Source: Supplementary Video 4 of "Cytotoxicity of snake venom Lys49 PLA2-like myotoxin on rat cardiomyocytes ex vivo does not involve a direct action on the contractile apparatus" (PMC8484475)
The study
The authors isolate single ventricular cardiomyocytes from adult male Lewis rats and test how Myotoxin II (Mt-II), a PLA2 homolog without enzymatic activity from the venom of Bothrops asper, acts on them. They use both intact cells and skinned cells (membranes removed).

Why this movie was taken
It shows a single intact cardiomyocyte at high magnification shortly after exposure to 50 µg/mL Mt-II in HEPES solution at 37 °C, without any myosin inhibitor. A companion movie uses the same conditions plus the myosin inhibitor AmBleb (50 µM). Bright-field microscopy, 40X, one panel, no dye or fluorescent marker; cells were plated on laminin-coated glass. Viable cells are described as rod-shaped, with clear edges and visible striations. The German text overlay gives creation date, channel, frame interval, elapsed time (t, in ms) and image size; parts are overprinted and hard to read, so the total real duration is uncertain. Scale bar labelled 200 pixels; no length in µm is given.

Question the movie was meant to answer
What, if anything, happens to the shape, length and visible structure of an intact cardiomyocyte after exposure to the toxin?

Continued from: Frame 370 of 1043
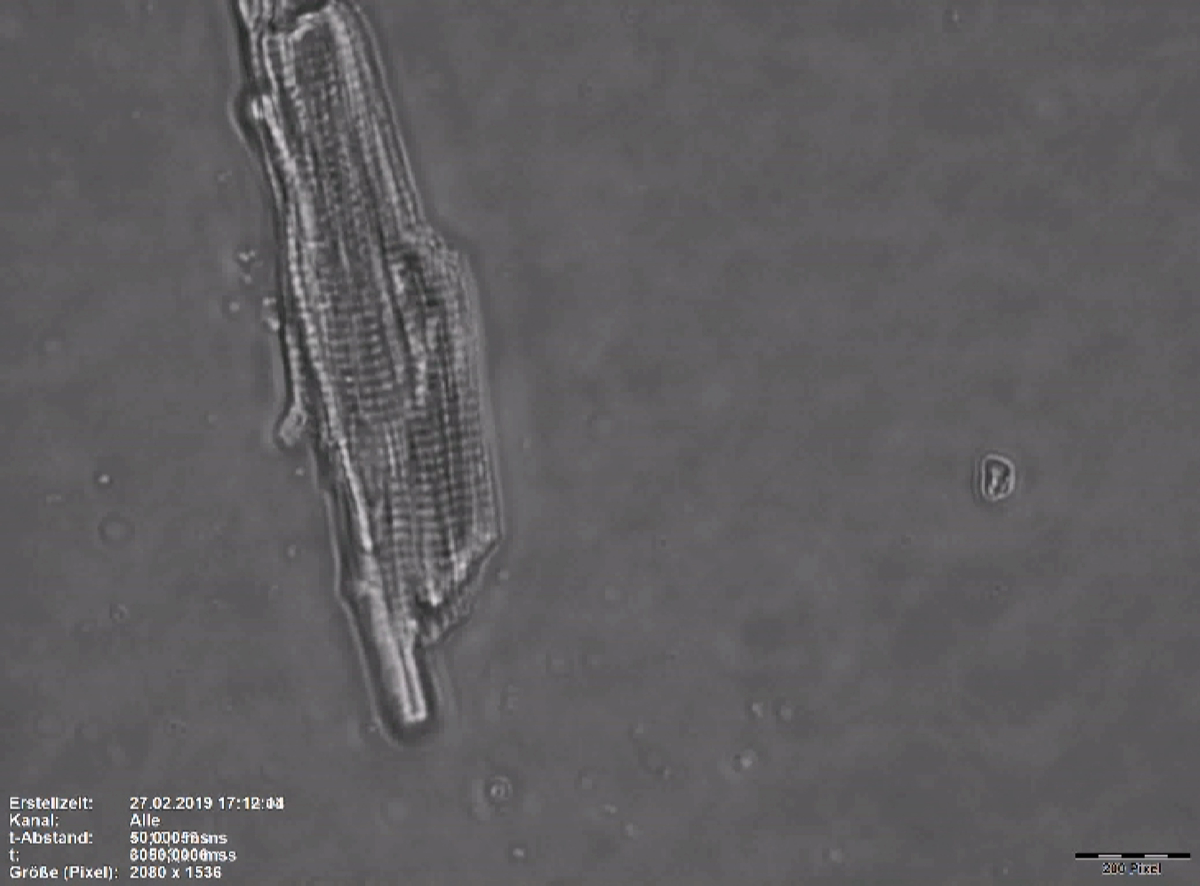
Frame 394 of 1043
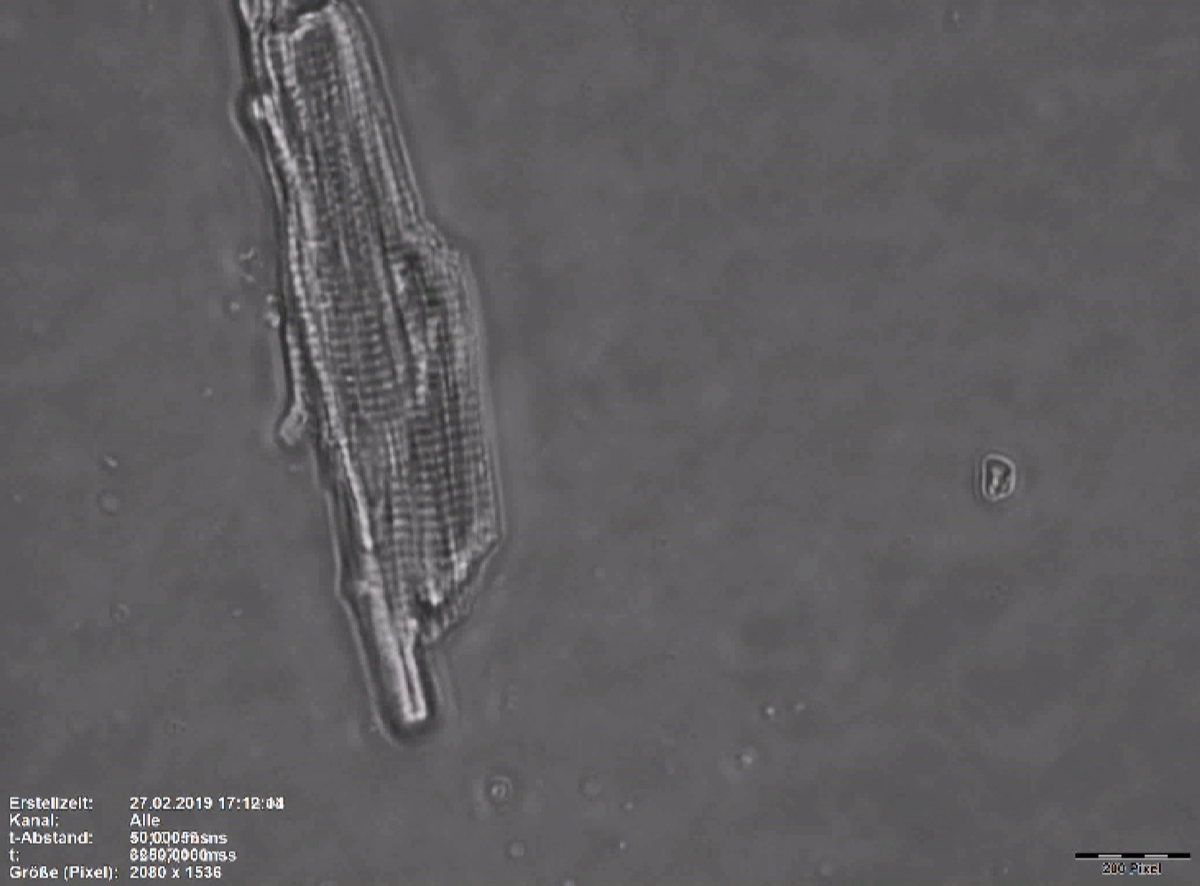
The cardiomyocyte probably makes another brief contraction and relaxes. Early on, its striations smear and the finger tip is drawn inward by roughly half a per cent of the visible length; the next image shows the tip, angled end and side spur back in place, with sarcomeres in the same spacing and register. The bath particle stays sharp, which ties the blur to the cell.

The slower clock suggests about 4 s in all. Once few crossbridges are pulling, titin, the elastic protein that recentres the filaments, and adhesion to the laminin probably restore the resting length. Prompt relaxation means SERCA and the sodium-calcium exchanger can still clear a calcium transient and ATP can still detach myosin. An Mt-II leak may be making spontaneous release likelier, but the sarcolemma shows no clear bleb and nothing here reports permeability.

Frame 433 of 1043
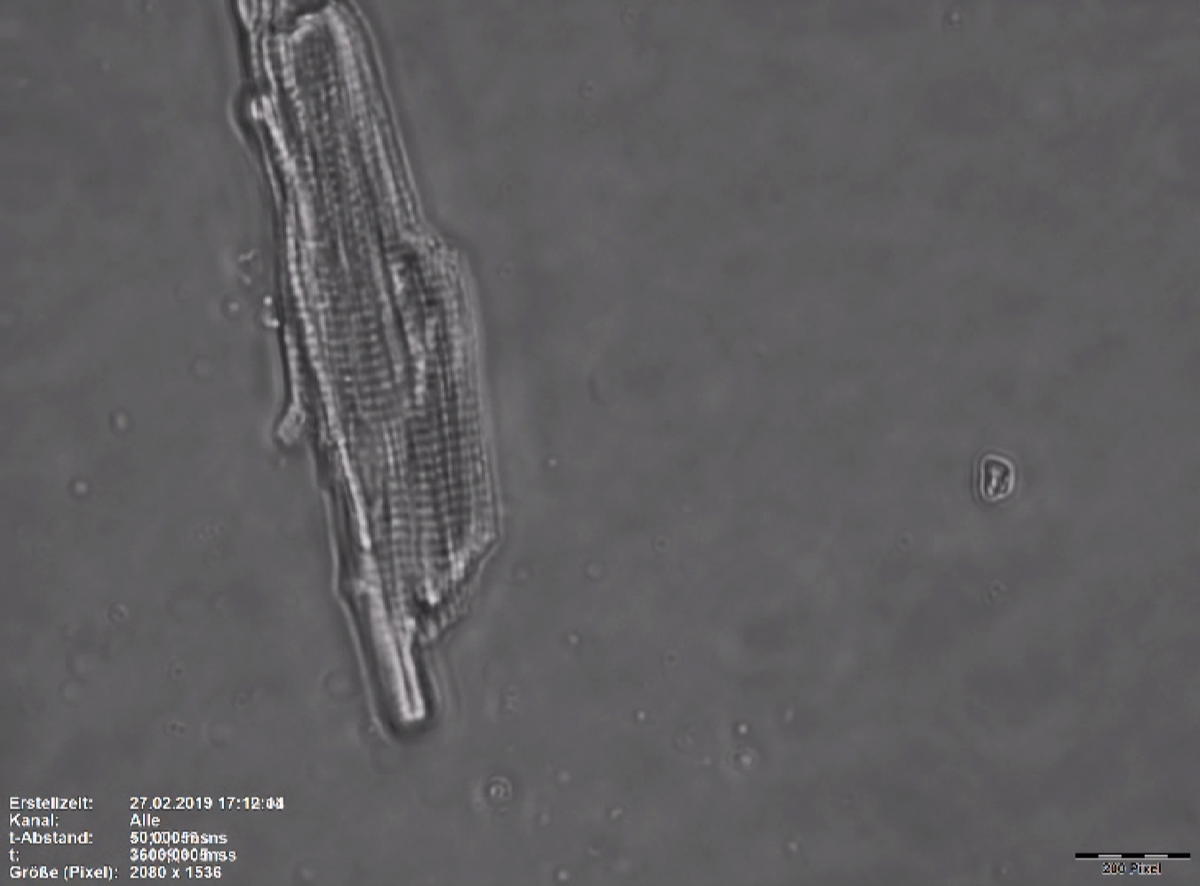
The cardiomyocyte probably contracts briefly twice more, each time relaxing fully. Its striations and free end blur and return in the same places, while the bath particle stays sharp. The second blur looks longer, but one image is simply repeated, so its true duration is unknown.

The slower clock suggests about 7 s for this interval. With the preceding one, that makes three episodes within about 10 s after a sparse period, spacing that suits spontaneous calcium release in a moderately loaded sarcoplasmic reticulum. The irregularity argues against pacing by regular action potentials. Between episodes the sarcomeres regain their spacing and register, so the calcium store, pumps and crossbridges still cycle normally. A leak through Mt-II lesions could be supplying the extra calcium, though shape alone cannot show it, and the cell has neither swollen nor visibly blebbed.

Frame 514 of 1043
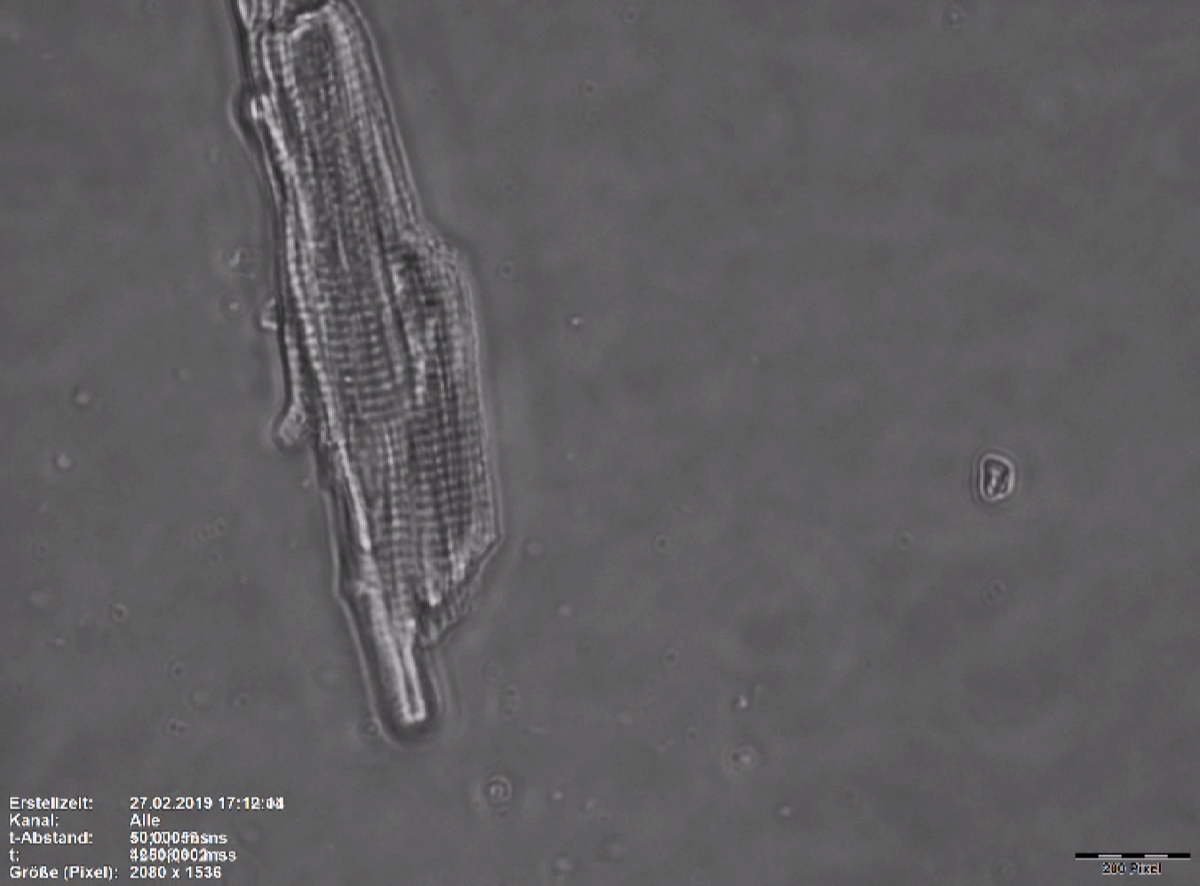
The cardiomyocyte is relaxed again and has not visibly changed. Its finger tip, angled end and side spur keep their positions, and its sarcomeres hold the same spacing and register for what the slower clock suggests is about 13 s. The outlines also show no widening and no clear bleb.

The myofibrils are therefore probably below the calcium level that recruits many crossbridges, with enough ATP for myosin to detach. Because myosin is not blocked here, this quiet cannot be put down to a disabled motor: a large, lasting rise in cytosolic calcium should have shortened the cell. After a small cluster of contractions the store has settled instead of escalating. Mt-II has thus produced no leak large enough to activate the sarcomeres continuously. Slow binding, a sublethal leak offset by calcium removal, and no action on this sarcolemma all remain possible.

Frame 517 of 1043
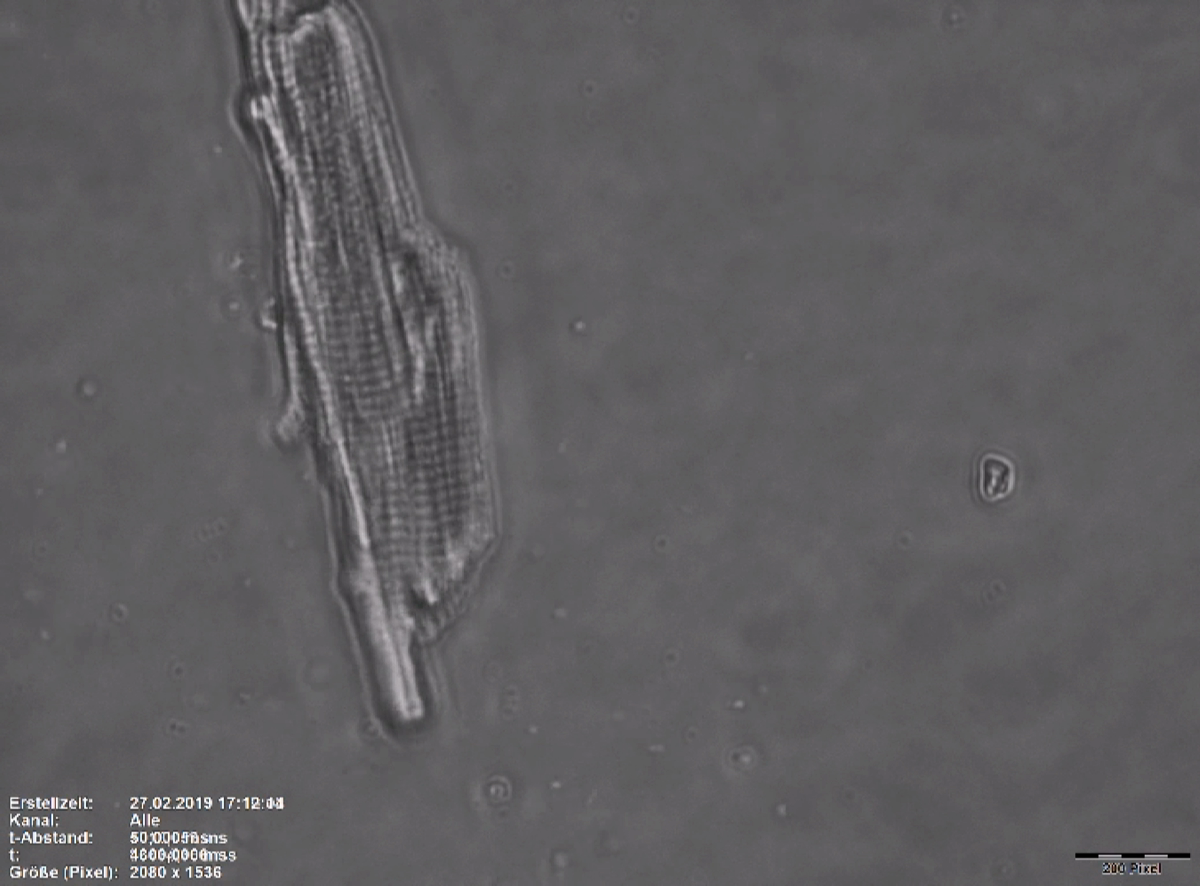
The cardiomyocyte appears to begin another small contraction. Its striations and the inner outlines of the narrow finger soften, and the finger tip shifts slightly, by less than one per cent of the visible length, while the bath particle stays sharp. The sarcomeres that can still be read keep their register.

Only one new image separates this moment from the last, probably about 1 s on the slower clock, so the blur most likely records movement within that image. Calcium released from the sarcoplasmic reticulum would let crossbridges draw the free end inward, and a slight lift of that end could add to the softening. One image cannot show whether the cell will relax, as before, or go on to shorten, and it is far too brief to test for a slow Mt-II leak.

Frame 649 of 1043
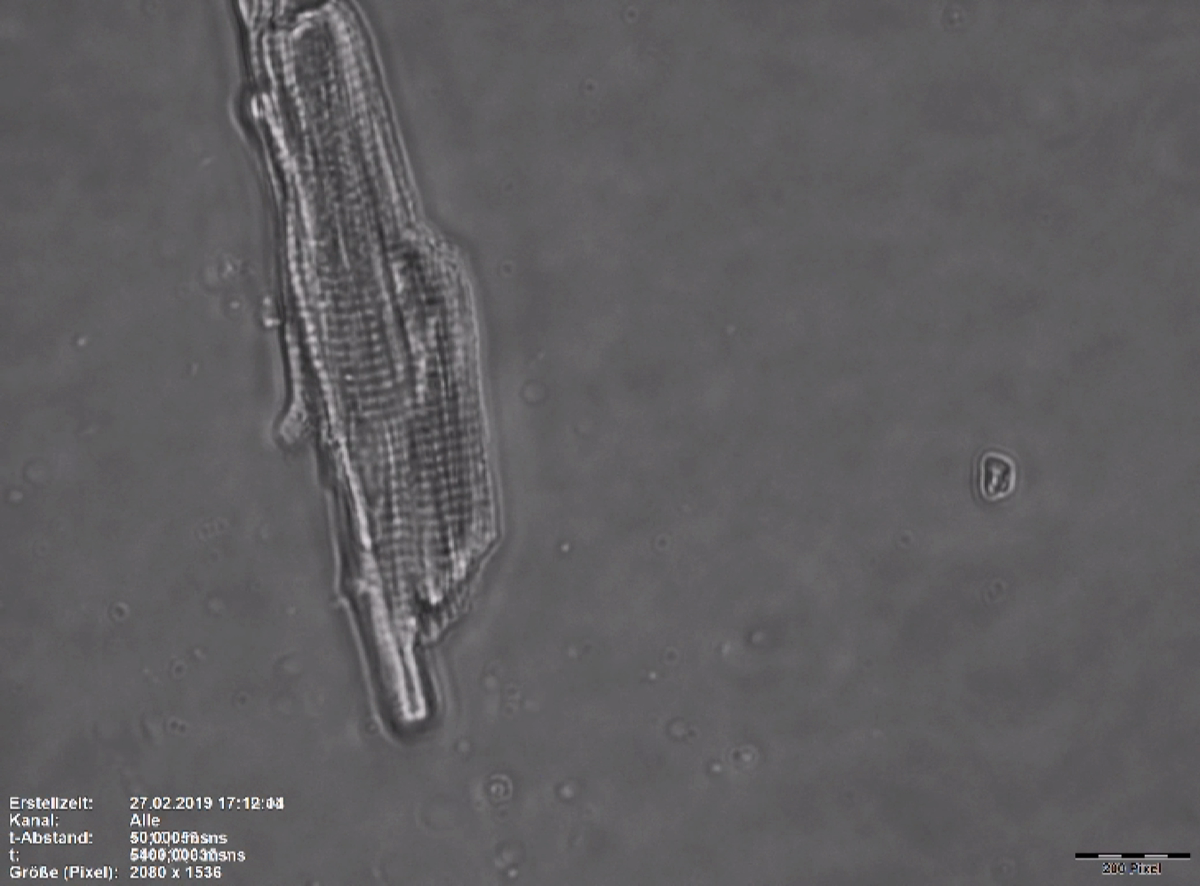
The cardiomyocyte relaxes from the episode just begun, its striations sharpening in the same places, and then blurs twice more with full recovery. The bath particle stays sharp, so these too are probably brief contractions, perhaps with a small lift of the free end, and not myofibrillar damage.

The slower clock suggests about 22 s here and nearly 110 s since the start. Across that time the resting sarcomere spacing has changed by no more than about 2%, with no clear widening or bleb. A growing calcium leak should shorten resting sarcomeres progressively once removal falls behind, and no such creep has built up. Diastolic calcium is therefore probably still low, and ATP sufficient for crossbridges to detach. The recurring contractions do suggest that calcium release is unstable, so a leak that the pumps and exchangers are offsetting, from Mt-II or otherwise, fits better than a wholly undisturbed cell.

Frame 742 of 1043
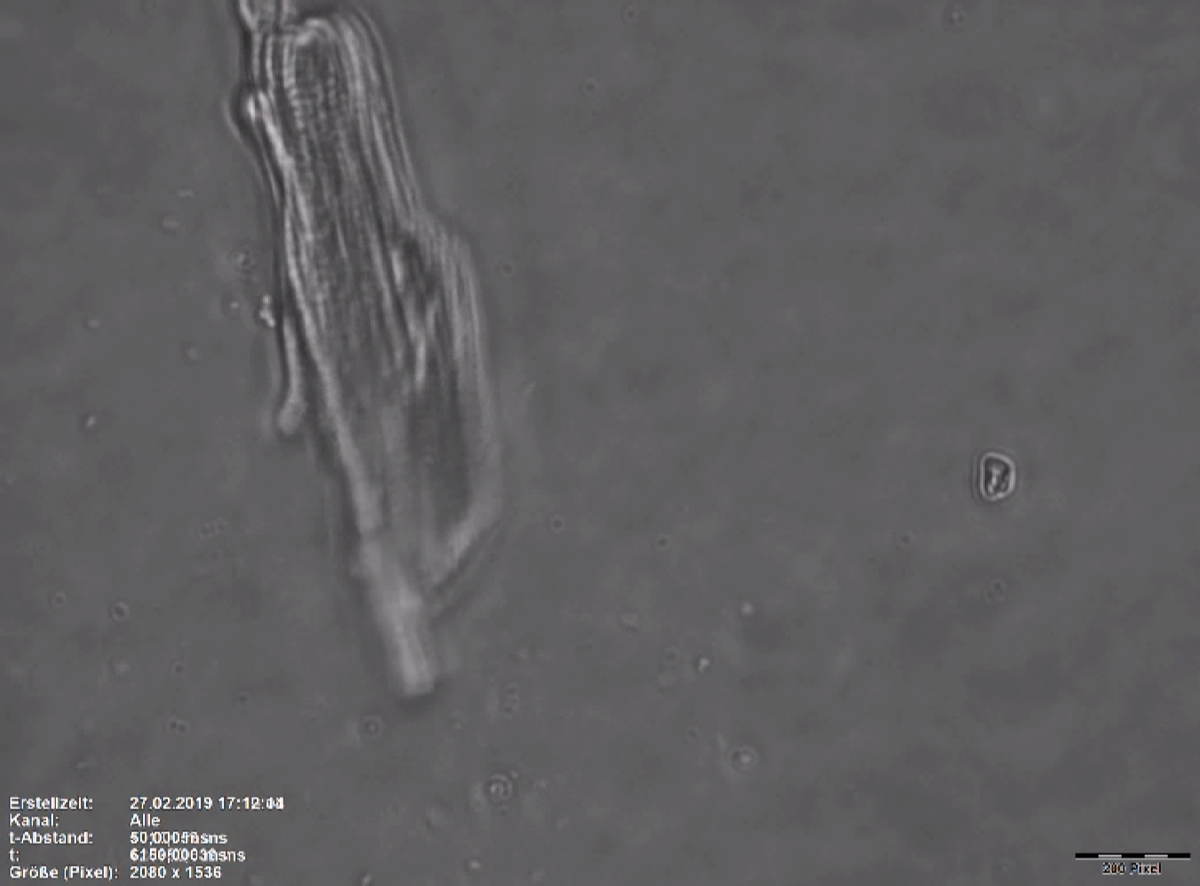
The cardiomyocyte passes from brief, reversible contractions to its first clear, sustained movement. It blurs once and recovers, then its striations stay softened for several seconds without the end shortening. Next the free end draws inward by about 2% of the visible length and, in the following image, by about 3%, while the cross-striations disappear from the lower half. The slower clock, now about 123 s, suggests 1 to 2 s for that pull, much faster than osmotic swelling and well suited to calcium-activated crossbridges.

The bath particle stays sharp. In mid-cell the lengthwise lines outlast the striations, as sliding sarcomeres would smear them, while the fully blurred free end has probably also lifted from the glass. Lost striations therefore do not prove broken myofibrils, and tilt could account for some of the apparent shortening.

An Mt-II leak that overloads the sarcoplasmic reticulum could trigger this, but so could a larger spontaneous release. Relengthening would favour a twitch or calcium wave; persistent shortening would favour contracture.

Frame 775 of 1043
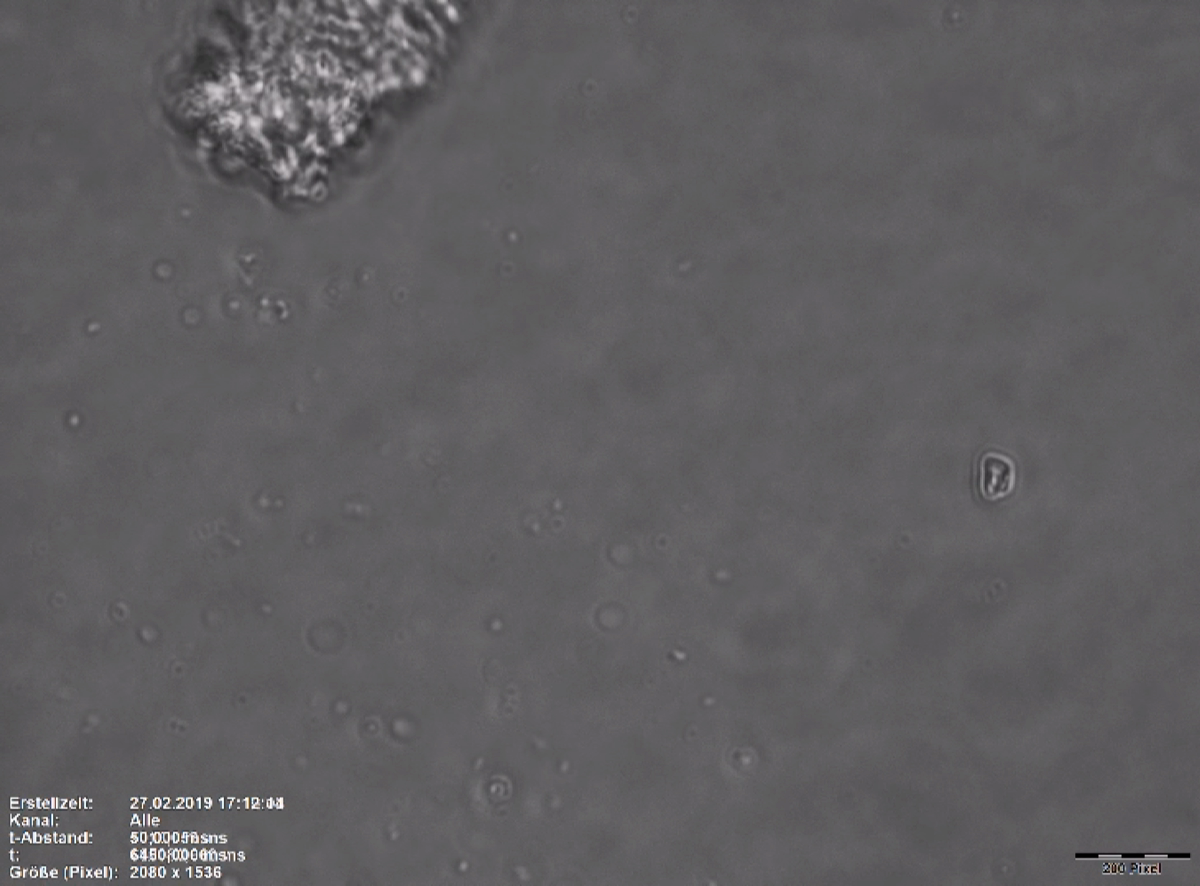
The cardiomyocyte goes into hypercontracture, with myosin pulling its sarcomeres far beyond normal twitch shortening. The free half first swings sideways, so laminin is not holding it. The body near the field edge then condenses into a granular mass, and the collapse spreads toward the free end, whose myofibrils are still drawn out lengthwise. The finger and side spur are pulled in last, leaving a blunt clump with crowded, irregular bands. The bath particle stays put, so the cell itself moved.

The slower clock suggests about 6 s (roughly 123 to 129 s). A calcium wave would be quicker: at about 118 µm/s, measured in permeabilised rat hearts (PMC9842683), one crosses a myocyte about 100 µm long in about 1 s. The spread therefore better fits calcium overload advancing along the cell, with each segment contracting as its removal fails, or a membrane tear widening as contraction pulls on it. An Mt-II lesion is the likely trigger, but this movie alone cannot exclude spontaneous death of an overloaded cell.

